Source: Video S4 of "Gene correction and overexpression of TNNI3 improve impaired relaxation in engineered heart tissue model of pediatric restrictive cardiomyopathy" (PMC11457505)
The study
The authors made induced pluripotent stem cells (iPSCs) from a child with restrictive cardiomyopathy carrying a heterozygous TNNI3 R170W mutation (cardiac troponin I), and an isogenic line in which CRISPR/Cas9 corrected the mutation. They turned both into cardiomyocytes and engineered heart tissues (EHTs) and compared calcium kinetics, contraction and relaxation.

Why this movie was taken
It shows a representative EHT from the corrected (isogenic) line, the comparison for the patient-line EHT in another video. Cells in a fibrin/Matrigel gel were cast around PDMS pillars (12 mm long, 1.2 mm diameter, spacing 6.5 mm) and cultured for 2 weeks. The caption says the tissue is paced at 1 Hz. It is a single-panel colour video, apparently a side view, with no fluorescent marker described. The framing differs between the first and last frames, so the camera or dish may have moved. The coloured bar is not explained. No clock, scale bar or frame rate is given. The frames carry no label; identification rests on the supplied caption.

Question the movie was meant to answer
Does the corrected-line tissue show contractile movement under pacing, and if so what does it look like?

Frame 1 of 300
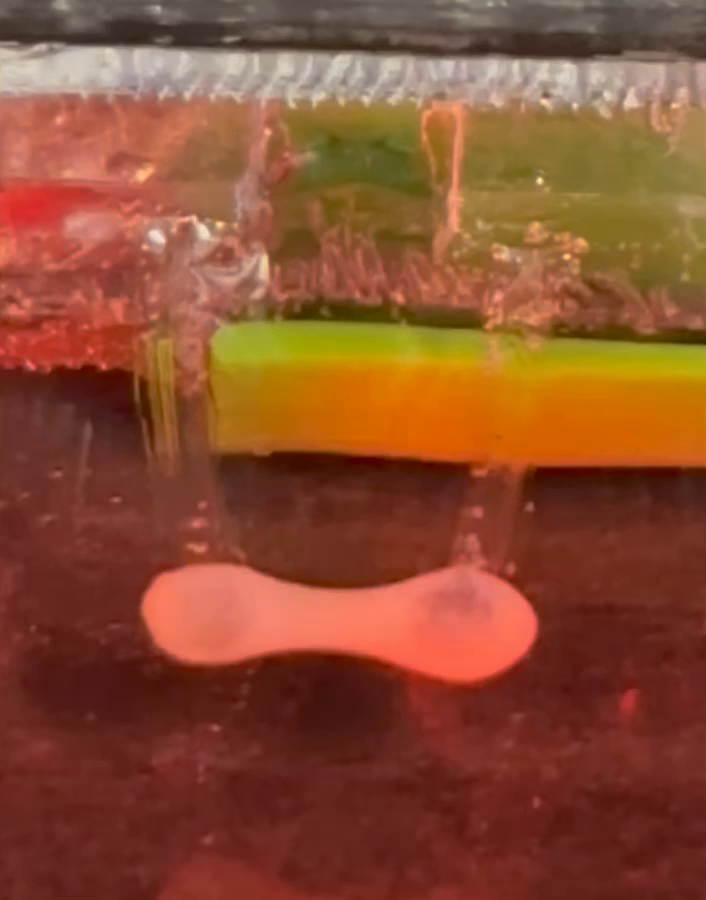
Human iPSC-derived cardiomyocytes, their troponin I mutation corrected, have compacted with their fibrin/Matrigel gel into one strip of heart muscle slung between two flexible PDMS pillars. Its dumbbell form, a narrow waist with a bulb around each pillar tip, reflects two weeks of remodelling: in engineered tissues generally, cells pull on the matrix and squeeze out fluid, and uniaxial tension between fixed ends tends to align them along the long axis.

Each 1 Hz pacing pulse should depolarise the cells, open L-type calcium channels and trigger calcium release. Calcium on troponin C then relieves troponin I's inhibition of actin–myosin, so the strip shortens and bends the pillars inward; as calcium is cleared, troponin I shuts the filament off again and the pillars spring back. Restrictive cardiomyopathy impairs that relaxation, so this corrected tissue supplies the reference beat for the patient line.

For now the tissue is intact and anchored at both ends, and the pillars seem to lean slightly toward each other, which would fit standing tension, although viewing angle or refraction could mimic it. One still cannot distinguish contraction from rest. With no calcium reporter, pillar bending and tissue shortening will be the only readouts.

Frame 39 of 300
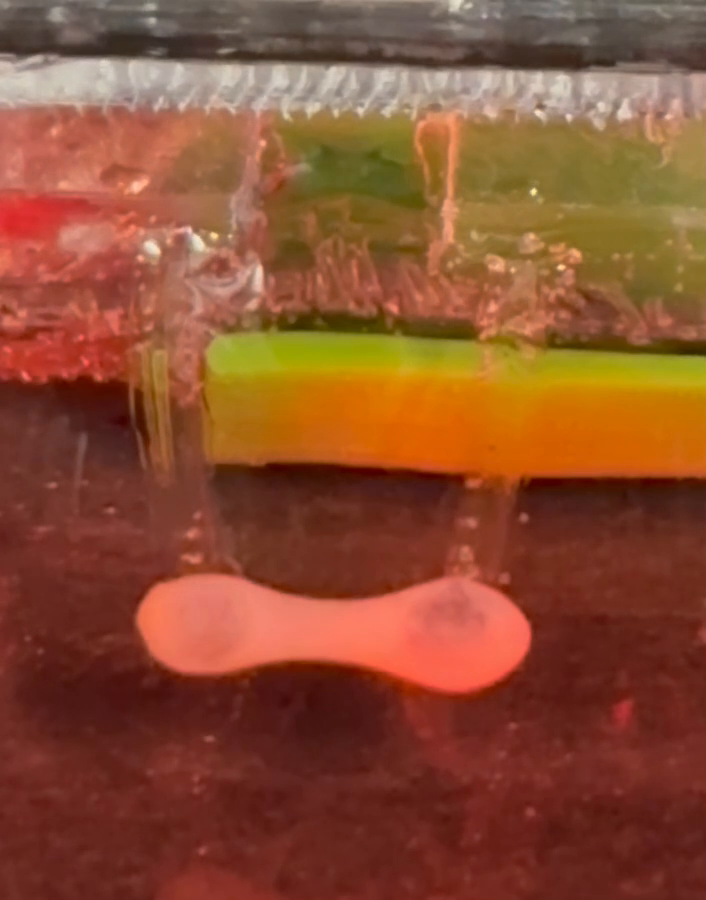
The muscle strip completes one full twitch and starts the next. It is still lengthening at the first frames, reaches its longest at about frame 5, shortens by about 1.8% to its shortest near frames 17 to 19, and is long again by about frame 36. By frame 39 it has already shortened by about 0.5%. Both ends move inward by nearly equal amounts, and the pillars move progressively less toward their bases, as two cantilevers pulled by one muscle would. The waist thickens by about 1% as the strip shortens, as expected if volume is conserved.

Such a small stroke need not mean weak force: the pillars resist, so cross-bridge work goes largely into tension. The return fits calcium leaving troponin C, by SERCA uptake and sodium–calcium exchange, so that troponin I blocks actin again while the bent pillars re-stretch the strip; no calcium signal shows this directly.

The whole-tissue displacement across these frames is camera drift, since the bar and pillar bases shift with it.

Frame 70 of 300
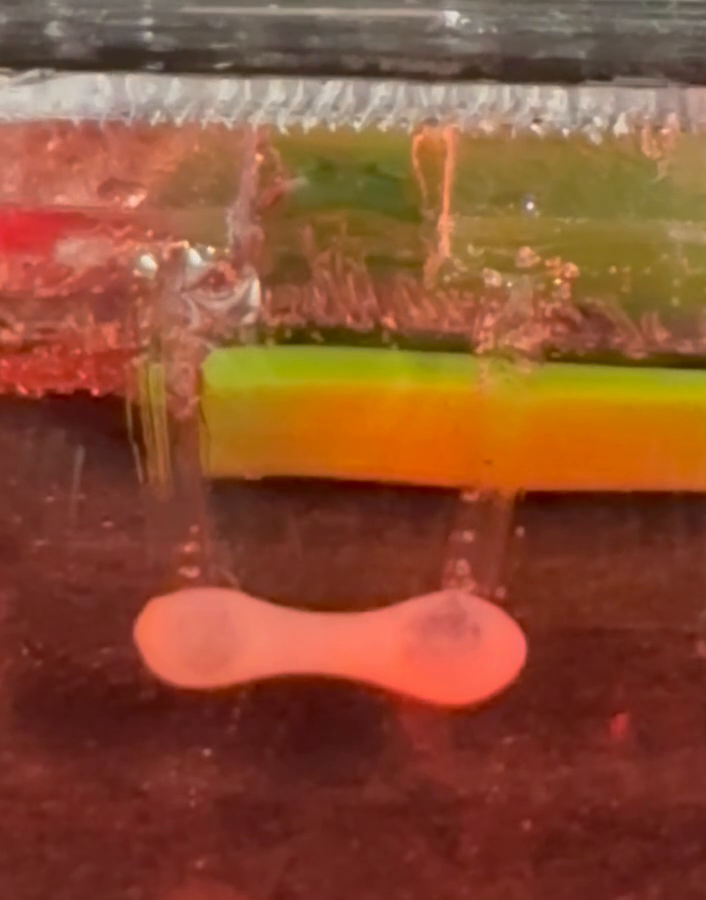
The muscle strip twitches a second time with the same stroke. The shortening that began just after frame 36 reaches its limit at about frames 45 to 51, roughly 1.7% below full length, and the strip is long again by about frame 65. A third shortening then starts, so at frame 70 the strip is already about 0.8% short, roughly half-way into its next contraction. Both pillar ends again come inward almost equally.

The two shortenings begin about 30 frames apart, which would match the stated 1 Hz pacing if the video runs at about 30 frames per second.

The strip returns to within about 0.1% of its previous longest length before it shortens again. Shortening therefore does not build up from one beat to the next, as expected if calcium falls far enough for troponin I to switch most thin filaments off between beats. It does not rest at full length, however: re-lengthening runs almost directly into the next contraction. Some residual tension at that turning point would be invisible here, so this does not establish complete relaxation.

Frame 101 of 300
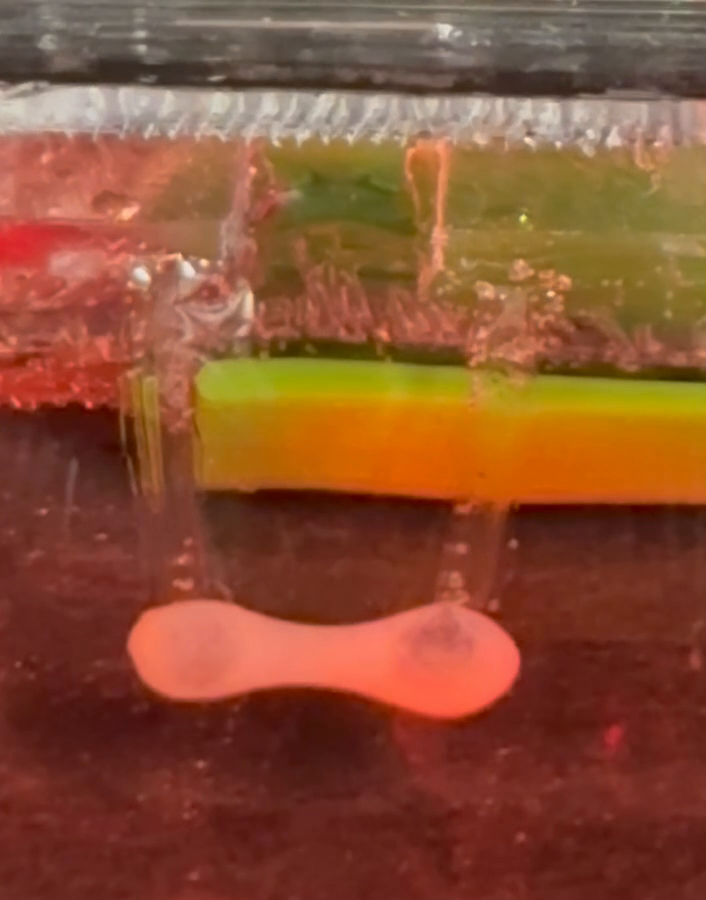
The muscle strip completes its third twitch and enters a fourth. It is shortest at about frames 75 to 82, about 1.7% below full length, and re-lengthens until about frame 95. By frame 101 it has shortened again by about 1%, more than half of a full stroke, so frames 70 and 101 look alike because they catch the tissue in the same phase of successive beats.

Three successive onsets about 30 frames apart, with nearly equal strokes, show a regular, whole-tissue beat. Many cardiomyocytes must be contracting nearly together to move both pillars; in cardiac tissue, gap junctions spread the depolarisation that makes this possible. Regular timing alone cannot separate captured pacing from stable spontaneous beating, because no stimulus marker is visible.

The strip again regains its earlier full length, apart from a slight apparent shrinkage that the pillar bases share as the camera shifts. The corrected tissue shows no accumulating contracture.

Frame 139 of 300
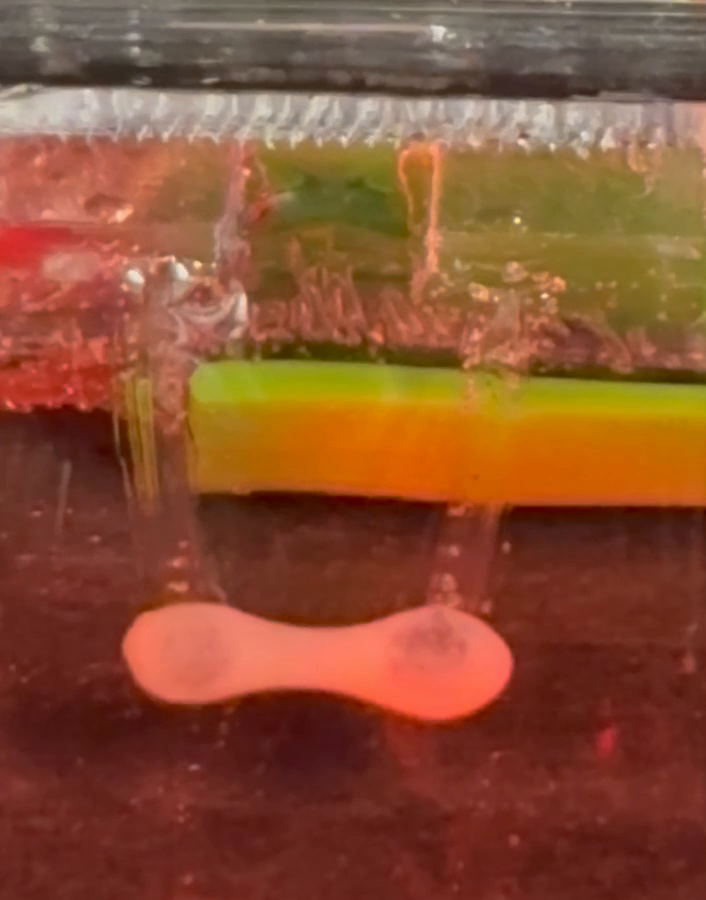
The muscle strip beats on without a pause. The contraction already under way at frame 101 reaches its limit at about frames 107 to 112, about 1.7% below full length; the strip re-lengthens until about frame 125 and then shortens again, so that frame 139 catches it almost at its shortest. Both pillar ends travel inward by similar amounts, and their stroke is as large as in the earlier beats.

The constant stroke says that about the same net pull loads the pillars each time. Calcium release and cross-bridge recruitment are therefore probably similar from beat to beat, with no sign here of alternating strong and weak beats or of a missed one.

The strip returns to its usual full length at about frame 125 before contracting again, with the waist and pillar attachments unchanged, so there is no contracture or slippage. Peak force cannot be read without the pillars' stiffness, and nothing here reports calcium.

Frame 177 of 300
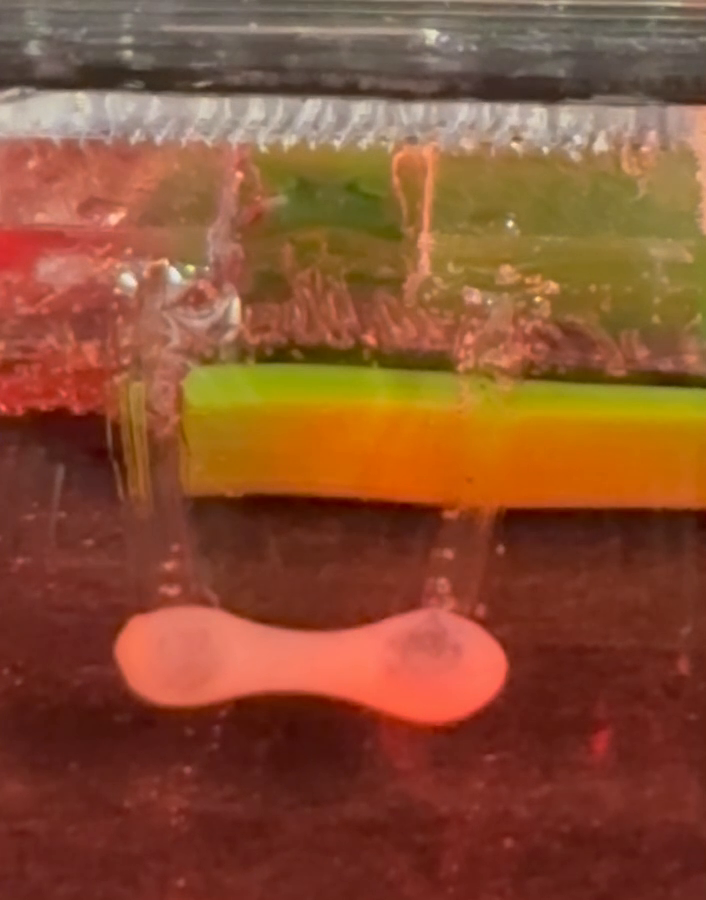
The muscle strip relaxes from one twitch and goes through most of another. It is at its shortest at about frame 140, re-lengthens until about frame 156, shortens by about 1.7% to a limit near frames 166 to 170, and has recovered about half of that by frame 177. Both ends take part about equally, as expected when synchronised cardiomyocytes pull two similarly compliant pillars together and elastic recoil re-stretches the strip as cross-bridges detach.

The stroke, the spacing of about 30 frames and the full length regained near frame 156 all match the earlier beats. The cells therefore keep contracting as one tissue, and the corrected tissue recovers its length between beats, consistent with troponin I switching the thin filaments off as calcium falls.

Shortening takes about 12 frames here, whereas half of the re-lengthening takes about 8 and the rest is still to come. Release is thus slower than recruitment, which is usual in heart muscle, where calcium clearance and cross-bridge detachment set the pace of relaxation.

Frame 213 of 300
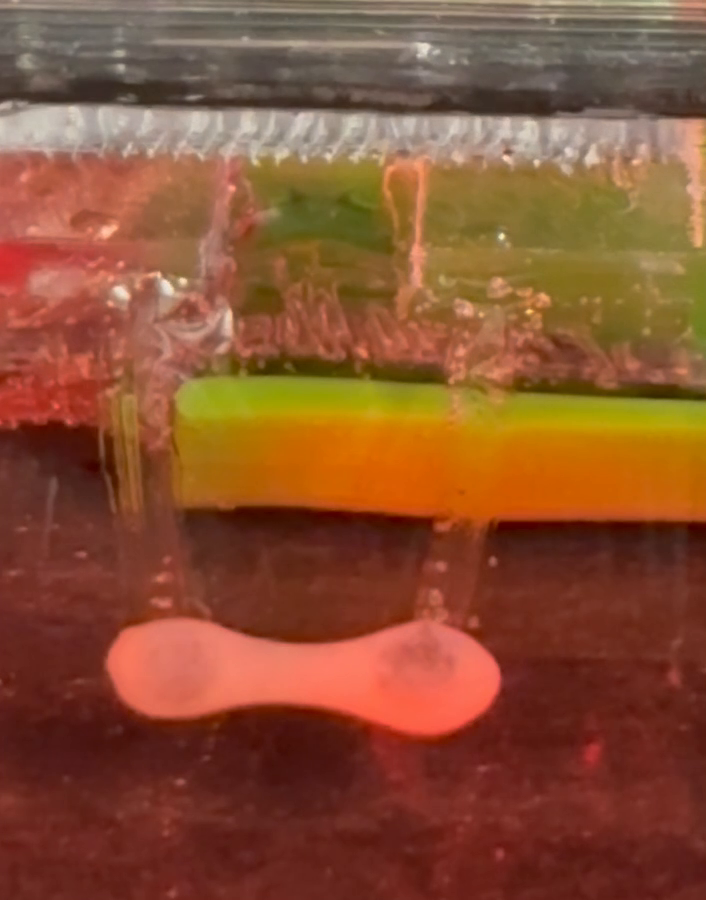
The muscle strip finishes re-lengthening, twitches again and almost fully recovers. It keeps lengthening until about frame 186, shortens by about 1.7% to its shortest near frames 195 to 202, and by frame 213 is back to within about 0.2% of full length. The two pillar ends move inward almost equally, so the pillars and the tissue's grip on them appear mechanically well matched.

This shortening begins about 30 frames after the one before, in step with the regular beat, though capture by pacing remains unshown.

The strip shortens over about 13 frames and needs about 17 to lengthen again, and its fastest shortening is nearly twice as fast as its fastest re-lengthening. That fits quick cross-bridge recruitment and slower release, limited by calcium clearance and cross-bridge detachment. The tissue has no visible plateau at full length: re-lengthening leads almost directly into the next contraction. The corrected tissue regains its length at this rate, but with little time at rest, and this does not show that its relaxation rate is normal.

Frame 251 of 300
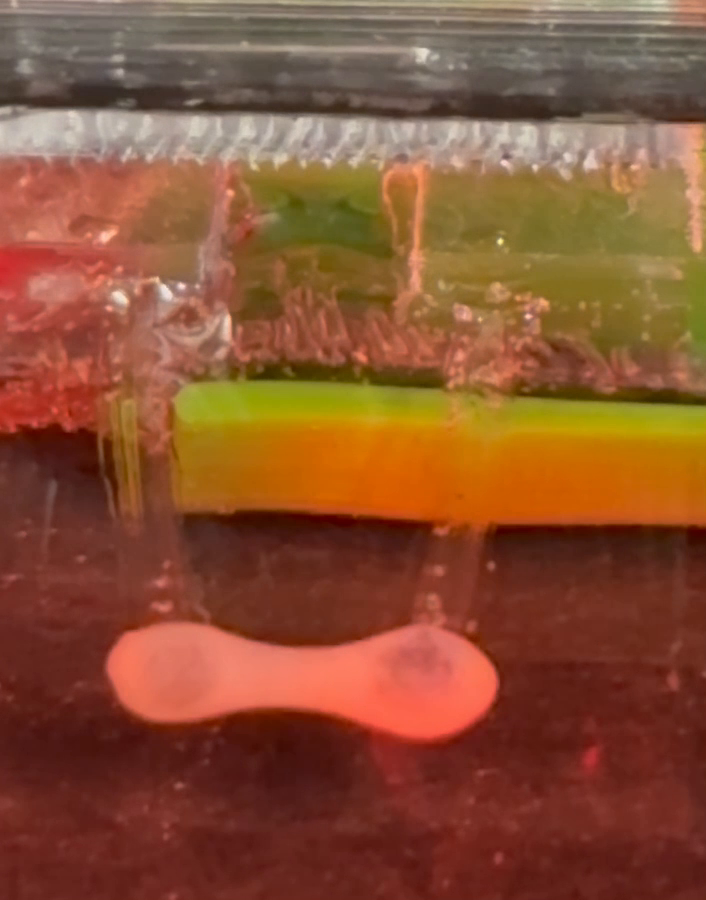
The muscle strip completes another twitch and is well into the next. It reaches full length at about frame 216, shortens by about 1.7% to its limit near frames 225 to 231, regains full length by about frame 246, and at frame 251 is already about 1% short. Both pillar ends move inward by the same amount.

The beats keep starting about 30 frames apart with strokes that hardly vary, so a regular, synchronised contraction is clear. This would match 1 Hz pacing at about 30 frames per second, but captured pacing and stable spontaneous beating still look alike here.

The asymmetry persists: about 12 frames of shortening against about 18 of re-lengthening. Each return to full length fits calcium leaving troponin C and troponin I blocking actin again while the bent pillars re-stretch the strip. The re-lengthening speed therefore mixes muscle release with pillar recoil, and it cannot be read as the rate of cross-bridge or calcium relaxation alone.

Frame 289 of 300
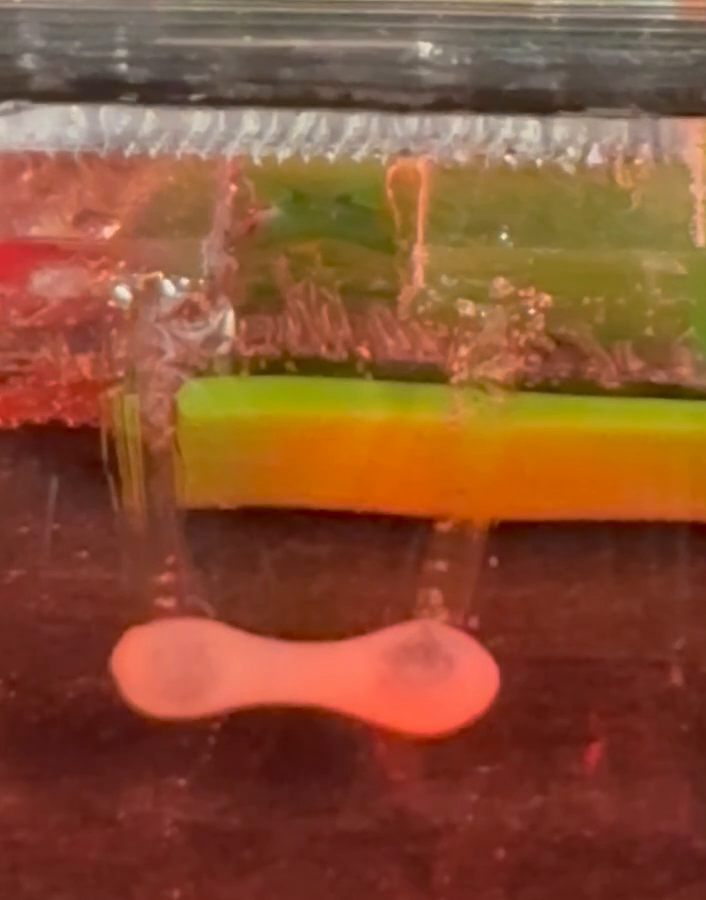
The muscle strip finishes one contraction, re-lengthens and completes the shortening of the next. It is shortest at about frames 257 to 262, reaches full length at about frame 276, and is again at its shortest, about 1.7% below full length, at frames 286 to 289. Both ends contribute almost equally.

The unchanged spacing and stroke mean that the cardiomyocytes are still contracting together and loading the pillars by about the same amount, with no sign of fatigue or lost beats. Full length is regained at frame 276 to within about 0.1% of earlier beats once the slight change in camera view is allowed for, which fits troponin I switching the filaments off as calcium falls and the pillars recoil, without accumulating contracture.

This part of the movie therefore shows clear, regular contraction of the corrected tissue. It does not show that pacing drives it, nor, without force, calcium or a matched comparison, that relaxation is faster than in the patient line.

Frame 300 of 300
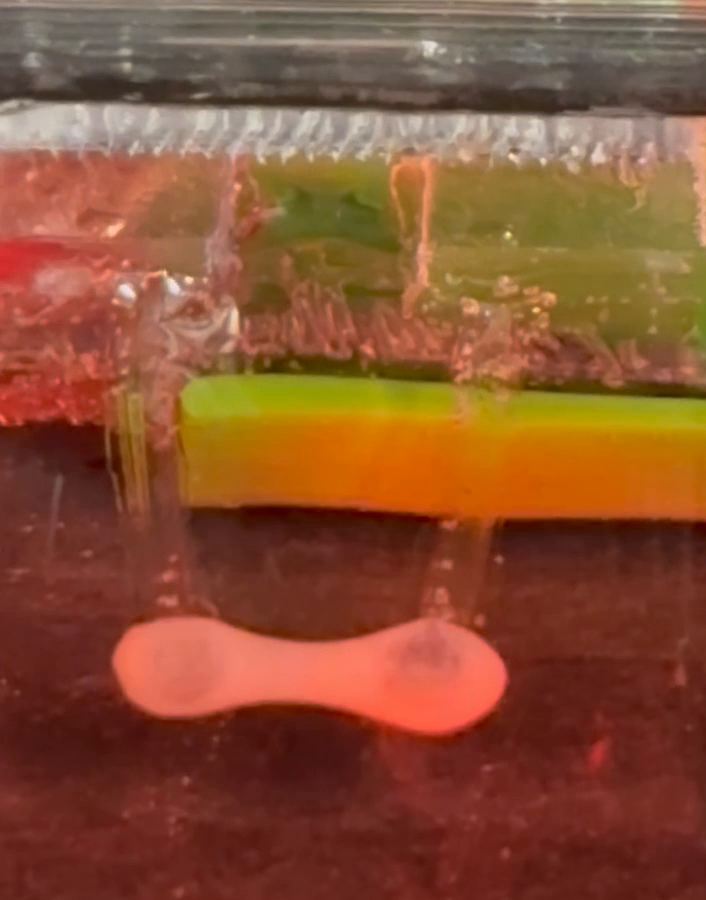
The muscle strip is relaxing as the movie ends. It stays at its shortest until about frame 291, then lengthens steadily, and by frame 300 has regained about 80% of the stroke, with a little still to go. Both pillar ends move outward together.

As calcium leaves troponin C, troponin I should block actin again; cross-bridges then detach and the recoiling pillars stretch the strip. Half of the return is reached about 6 to 7 frames after the shortest point, or about 0.2 s if the video runs at about 30 frames per second, which is not stated, and the length is still rising at the last frame.

The corrected tissue thus ends part-way through an ordinary re-lengthening, with its waist and attachments intact. This last stroke again shows a small, reversible contraction; neither pacing capture nor rescued relaxation is shown by it alone.

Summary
Human iPSC-derived cardiomyocytes with a corrected troponin I gene form one muscle strip anchored to two flexible pillars, and the strip beats throughout the movie. In such tissue, depolarisation releases calcium, calcium on troponin C lifts troponin I's block on actin, and cross-bridges load the pillars. As calcium is cleared the block returns and pillar recoil re-stretches the strip.

The strip makes ten strokes, each shortening it by about 1.7% (roughly 0.1 mm if the stated pillar spacing sets the scale). They begin near frames 5, 36, 65, 95, 125, 157, 186, 216, 246 and 276, about 30 frames apart, or 1 Hz if the video runs at about 30 frames per second. Both ends move inward almost equally, the pillars move less toward their bases, and the waist thickens by about 1%. Shortening takes about 13 frames and re-lengthening about 17. Once a slight change in camera view is allowed for, every complete beat returns to the same full length within about 0.1%, so there is no contracture, slippage or remodelling. The larger shared shift of tissue, bar and pillar bases is camera drift. The movie ends with the last stroke about 80% recovered.

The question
Yes: the corrected tissue contracts visibly. Its beat is a small, smooth, symmetrical inward pull on both pillars, well above the measurement scatter and almost identical from beat to beat. Shortening is faster than re-lengthening, and the strip has no clear pause at full length before the next beat.

The rhythm is what 1 Hz pacing would give at an ordinary video rate, and the study's pillar-tracking videos, captioned as 1 Hz, also show a beat about every 30 frames. Capture is likely but not proved, because there is no stimulus marker or stated frame rate. The movie alone cannot show rescued relaxation. In other work the R170W mutation strongly raised the calcium sensitivity of skinned fibres (PMC7077804), which would favour slow relaxation; testing the correction needs matched tissues with force and calcium. iPSC-derived cardiomyocytes can also keep the fetal troponin I isoform in long-term culture (PMC4223713), so the corrected protein may be only part of the troponin I at work here.

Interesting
1. *Standing tension.* The pillars lie closer together at the tissue than near their bases, a difference much larger than any stroke, even at full length. Gel compaction and resting cell tension could both hold them there. I am moderately unsure, since refraction or the mould could mimic it. Compare pillar positions before casting, under blebbistatin or mavacamten, and after removing the tissue.

2. *No rest between beats.* Re-lengthening runs almost directly into the next shortening, whereas the pillar-tracking video of a corrected tissue (Video S6) shows a quicker stroke and a nearly flat interval between beats. Cooler medium, a different tissue or temporal smoothing in this video could explain it; I cannot choose among them. Film one tissue both ways at known temperature and frame rate, and slow the pacing to see whether length rises further.

3. *Uniform beats.* Strokes here vary little, while the companion tissue in Video S3, presumably the patient line, makes strokes of about 1 to 3% at uneven intervals. That could mean unstable calcium cycling or incomplete capture in that tissue, or only one unrepresentative tissue. Confidence is low with one tissue each. Record a stimulus marker, calcium and force in several tissues per line.

